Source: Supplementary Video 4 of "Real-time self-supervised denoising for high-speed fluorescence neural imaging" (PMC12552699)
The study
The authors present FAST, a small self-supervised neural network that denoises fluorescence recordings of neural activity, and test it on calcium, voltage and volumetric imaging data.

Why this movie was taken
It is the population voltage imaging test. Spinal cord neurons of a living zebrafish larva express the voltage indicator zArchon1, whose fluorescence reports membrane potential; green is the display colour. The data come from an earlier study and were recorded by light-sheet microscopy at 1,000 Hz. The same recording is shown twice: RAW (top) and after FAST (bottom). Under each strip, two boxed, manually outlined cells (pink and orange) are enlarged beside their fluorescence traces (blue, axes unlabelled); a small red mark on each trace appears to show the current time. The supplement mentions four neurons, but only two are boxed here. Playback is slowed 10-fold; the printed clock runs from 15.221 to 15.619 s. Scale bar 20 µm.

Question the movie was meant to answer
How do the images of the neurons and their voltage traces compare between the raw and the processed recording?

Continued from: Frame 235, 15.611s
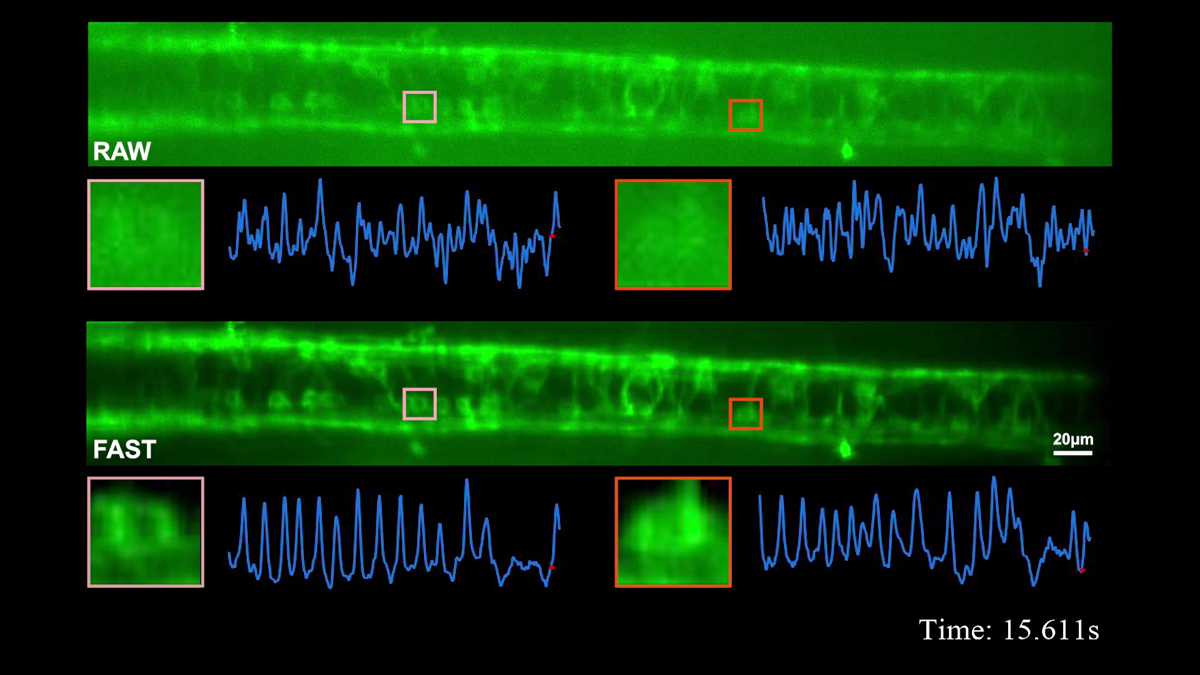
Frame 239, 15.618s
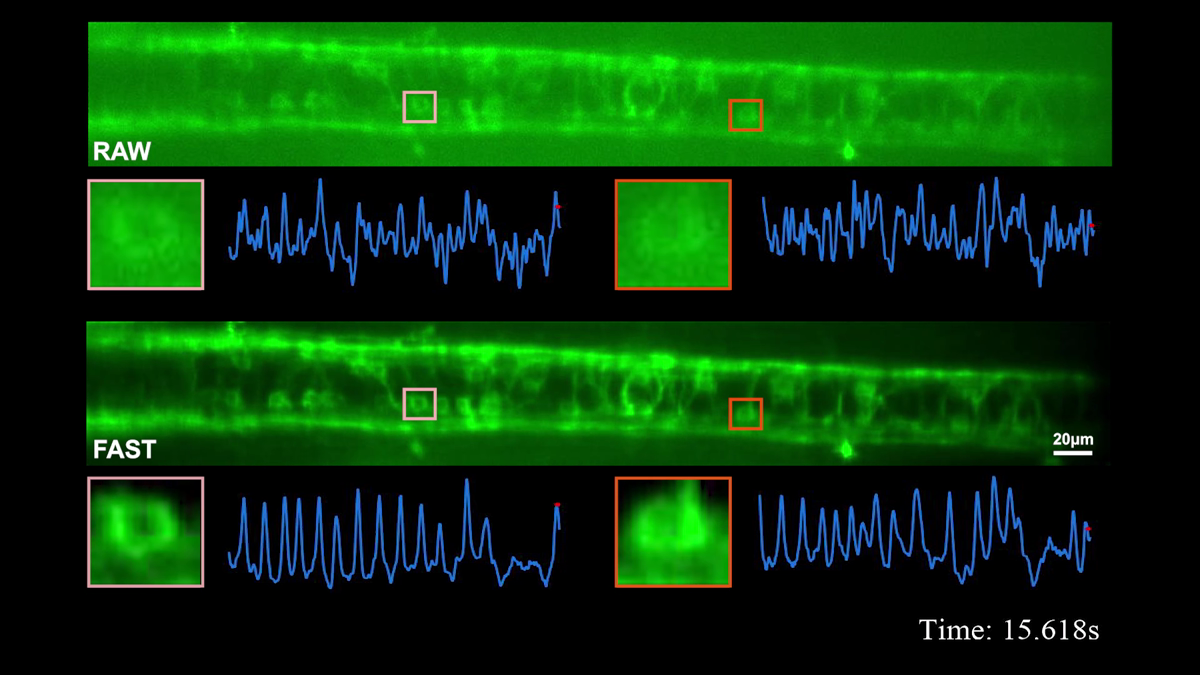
The restarting circuit now excites both boxed neurons almost together. In FAST, the pink-boxed cell climbs throughout the interval to a near full-sized peak at 15.618 s, its first since about 15.532 s, with its membrane ring brightening. The orange-boxed cell depolarises from its trough and peaks near 15.616 s, about 16 ms after its last peak. That peak is smaller than the one before in the trace and is just starting to fall.

The near-coincidence, a few tens of milliseconds after a shared silence, fits returning common drive better than stable alternation between the two cells. Pink's rise is as large as its earlier ones but starts from its dimmed resting level, and the side of its ring next to a neighbouring cell stays much dimmer than before the pause. That side may carry a local change, such as focus or overlapping membrane, that is not pink's voltage.

RAW supports both rises, and pink's ring becomes faintly visible there. But both RAW markers peak near 15.616 s, so orange's 2 ms lead is insecure. The clip ends too soon to show whether the rhythm regains its 25 ms period.

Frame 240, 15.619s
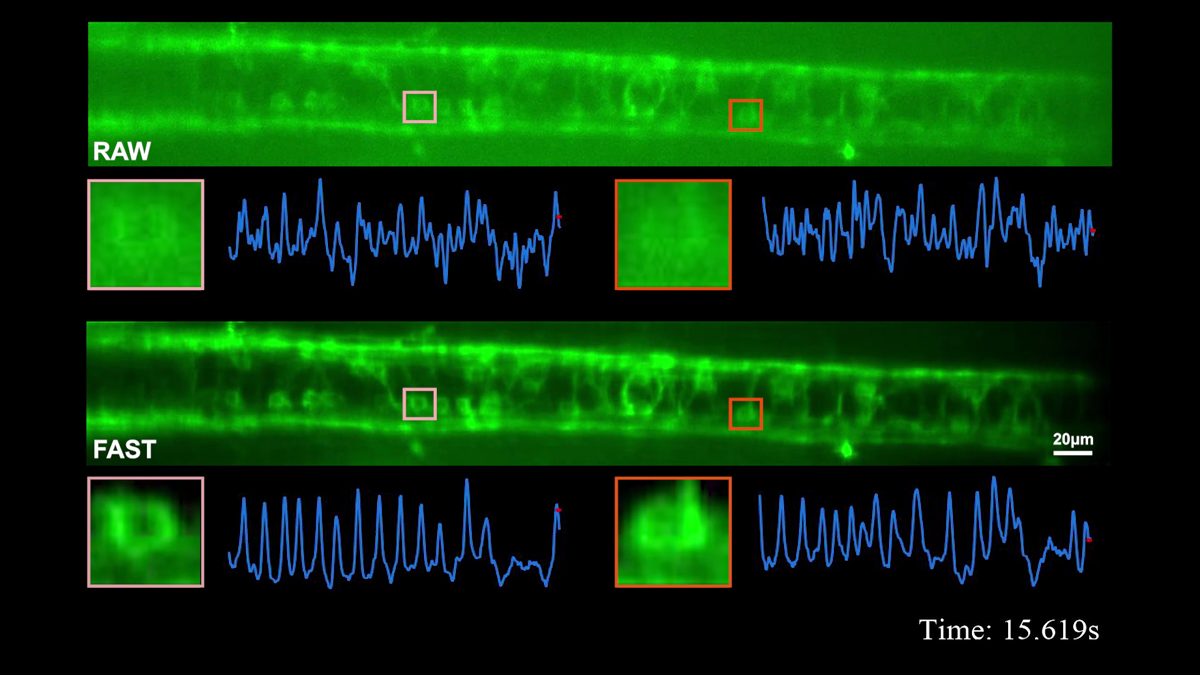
Both neurons begin to repolarise as the clip ends, so this shared depolarisation lasted only a few milliseconds at its top. In FAST, the orange-boxed cell is already about halfway down from its modest peak, while the pink-boxed cell has only just passed its near full-sized one; neither soma outline changes clearly in 1 ms. Falling excitation and potassium current probably contribute to both repolarisations, but one millisecond cannot separate them. RAW shows both cells falling too, with pink further down from its peak than in FAST, so orange's lead remains insecure.

Across the clip, FAST shows pink cycling mostly every 25 ms and orange at a less regular 13–40 ms, with a shifting lag and some unmatched peaks, until the labelled cells along the cord pause together and restart. Shared swim-like drive plus cell-specific input explains this best. The RAW traces support many of the larger peaks, and the RAW images, viewed over each whole cell, support most of the small ones too. Without electrical recording, the peaks could still be smoothed spikes rather than synaptic depolarisations.

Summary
The larval spinal cord contains motor neurons and interneurons that drive swimming. zArchon1 in their membranes brightens with depolarisation, so each trace follows voltage at up to 1 ms resolution. In FAST, the pink-boxed neuron depolarised mostly every 25 ms from 15.22 s. The orange-boxed neuron was less regular, at 13–40 ms, often peaking 8–10 ms after pink. Both cycles shortened to about 16 ms near 15.30 s. Their timing then loosened: the lag shrank to 2 ms near 15.33 s, orange skipped a turn near 15.43 s, and it led pink by 3 ms near 15.45 s. Many unboxed neurons cycled too, at their own phases. From about 15.53 s the labelled cells dimmed together and stayed quiet for about 50 ms, then restarted one after another from about 15.594 s. A shared swim drive plus cell-specific synaptic input probably explains this; other voltage imaging found larval spinal neurons oscillating at constant phases of fictive swimming, alongside spiking neurons that are not phase-locked (PMC13016137). The peaks could be rhythmic synaptic depolarisations or smoothed spikes.

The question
Partly answered. The image comparison is clear: FAST resolves the pink neuron's membrane ring and the tissue between the bright bands, which are barely visible or hazy in RAW (15.221, 15.304, 15.514 s). The trace comparison is clear in form: FAST shows well-separated peaks with smoother troughs, while the RAW traces follow them only moderately (correlation about 0.7) and sometimes differ, as at 15.382 s, when pink is almost in its trough in FAST but still high in RAW. Averaging the RAW image over each whole cell brings out nearly all the same peaks, the skipped orange turn and the pause, so FAST did not invent them. Two limits remain. The drawn traces appear to have a moving baseline subtracted, so slow changes, trough depths and record heights in them are unreliable. And without an electrode, the movie cannot show which waveform is nearer the true voltage; in the paper's single-cell movie, electrode spikes of equal height become FAST peaks of unequal height.

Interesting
First, the lag between the neurons varies, and orange skips a turn near 15.43 s. This could mean separate inputs, including inhibition, on a shared rhythm, or that orange belongs to a class less tied to swim phase. I am fairly sure of the variation, less of the cause. Patch-clamping both cells with a ventral root recording, with and without strychnine, would test it.

Second, the labelled neurons pause together and settle below their earlier troughs while unlabelled background stays steady. This could be the loss of a sustained swim depolarisation, though pink's larger dimming may be partly local. I am confident of the pause, seen in both recordings, but one example cannot show whether it recurs. Many episodes, with ventral root recording and traces without baseline subtraction, would test it.

Third, spots outside the cord flare and fade in both recordings while the cord stays still. Those on one side lie about 220 and 105 µm apart and two on the other about 93 µm apart, with one facing pair, and one drifts about 2 µm in 20 ms. Such spacing would suit blood cells in vessels repeated once per body segment; pigment or shifting tissue is also possible, and their identity is a guess. Labelling blood cells or vessels, or briefly stopping the heart, would test this.

